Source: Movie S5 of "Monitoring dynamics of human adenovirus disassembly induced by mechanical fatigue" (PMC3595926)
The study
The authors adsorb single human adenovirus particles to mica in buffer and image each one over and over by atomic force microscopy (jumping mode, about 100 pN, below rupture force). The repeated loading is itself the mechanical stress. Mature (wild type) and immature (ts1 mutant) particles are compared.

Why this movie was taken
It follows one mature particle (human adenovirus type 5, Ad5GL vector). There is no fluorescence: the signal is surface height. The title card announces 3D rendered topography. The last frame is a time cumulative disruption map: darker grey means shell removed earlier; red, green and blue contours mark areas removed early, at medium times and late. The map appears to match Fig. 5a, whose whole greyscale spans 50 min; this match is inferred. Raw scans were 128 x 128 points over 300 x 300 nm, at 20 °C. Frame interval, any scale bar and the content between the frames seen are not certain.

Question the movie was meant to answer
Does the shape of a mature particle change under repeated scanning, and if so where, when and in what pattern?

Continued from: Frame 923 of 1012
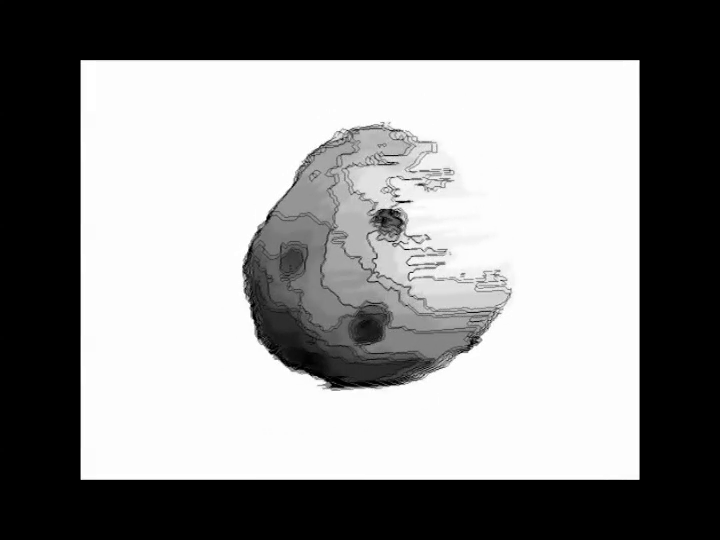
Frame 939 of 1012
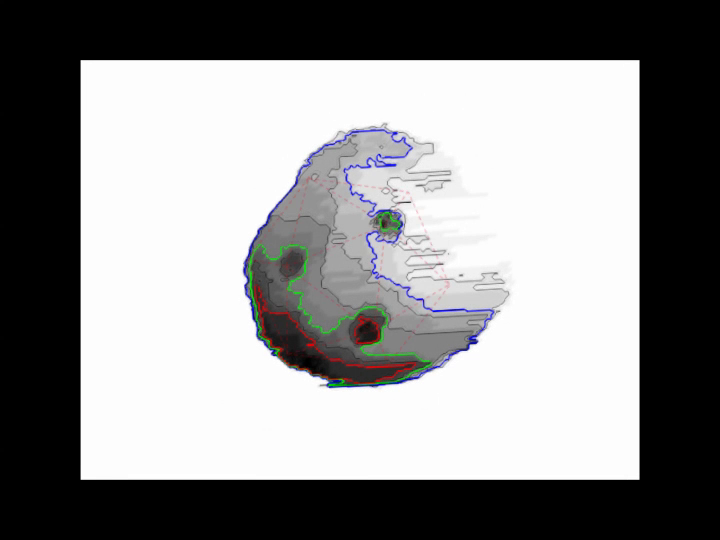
The virus loses nothing further here; its damage record is flattened and divided into early, intermediate and late loss over the fitted icosahedron. Only one upper-facet penton site falls inside the early contour, together with the flank crescent, whose darkest part lies about where the model puts an upper-flank vertex. The other two upper-facet sites are outlined only at the intermediate stage.

The intermediate front is scalloped. It has taken in both nearer vertices but lags between them, while the far hole remains separate until the late contour bulges around it. Such a front arises when vertex holes open first and are then joined by hexon loss spreading from the broken flank. From other work, protein IX binds the hexons in each facet's centre (PMC3386624), which probably slows spread between vertices. Existing holes would scallop any advancing front, however, so the map cannot isolate that effect.

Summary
Human adenovirus closes its genome inside a shell of hexon trimers, with a penton at each vertex and minor proteins cementing the joints. Here repeated gentle tip loading, not a cell, opens one mature particle. At 0 min it stands closed with a level top. Two vertex sites are marked as released pentons by 8 min, a third by 14 min and a fourth by 20 min. The damage map places these at three upper-facet vertices and one upper-flank vertex, with matching first losses between about 6 and 20 min. Wall begins crumbling beside the flank vertex at about 14 min, and damage accelerates after 25 min. The map marks about half the model outline by 31 min and 70% by 36 min, a little of it from a torn scan, while the far upper-facet hole is still separate. The front touches that hole by 42 min. The last high half still stands at 45 min and falls by 48 to 50 min, leaving a low, ragged body. Lost vertices probably leave neighbouring hexons with less support, but a nearby broken edge seems needed for rapid collapse.

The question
The movie answers clearly for this particle: its shape changes, first at separate vertices and then by collapse from one flank. Frames 213, 329 and 447 show the changing topography, frames 691 and 807 the timing, and frame 939 the whole pattern. There, three compact holes match the fitted upper-facet vertices of frame 575, and the earliest broad loss lies about an upper-flank vertex. Only one upper-facet hole is contoured as early; the other two are intermediate. Penton identity is inferred from position and annotation. The two companion movies of mature particles also lose upper-facet pentons before one side collapses, so the pattern is not unique to this one. This movie cannot separate fatigue from sideways force, or reveal what maturation contributes, since no immature particle appears in it.

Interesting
- The far vertex stays an isolated hole from about 17 min until about 39 min. Penton loss alone may therefore not destabilise its hexons quickly; in one companion mature particle two such holes are still isolated at 76 min. I am fairly sure of the delay but unsure of the cause. Rotating the scan direction on many particles would show whether collapse follows the tip or the vertex holes.

- The intermediate front lags between the two nearer vertices. Facet centres may resist spread, perhaps through protein IX. Confidence is low, because existing holes would scallop any front. Particles lacking protein IX, imaged the same way, should show a straighter, faster front if this is right.

- Small bodies accumulate on the mica, roughly 30 to 40 nm wide by the topography's bar. That bar disagrees with the map's model by about 1.6-fold, so they are probably nearer 20 to 25 nm. They could be single capsomers broadened by the tip, as similar debris was read in later work (PMC10081844), or hexon clusters; mild disruption can release groups of nine hexons (PMC3386624). Accumulation is fairly certain, identity is not. Measuring their heights and volumes against purified hexons, pentons and groups of nine, with the same tip, would test this.

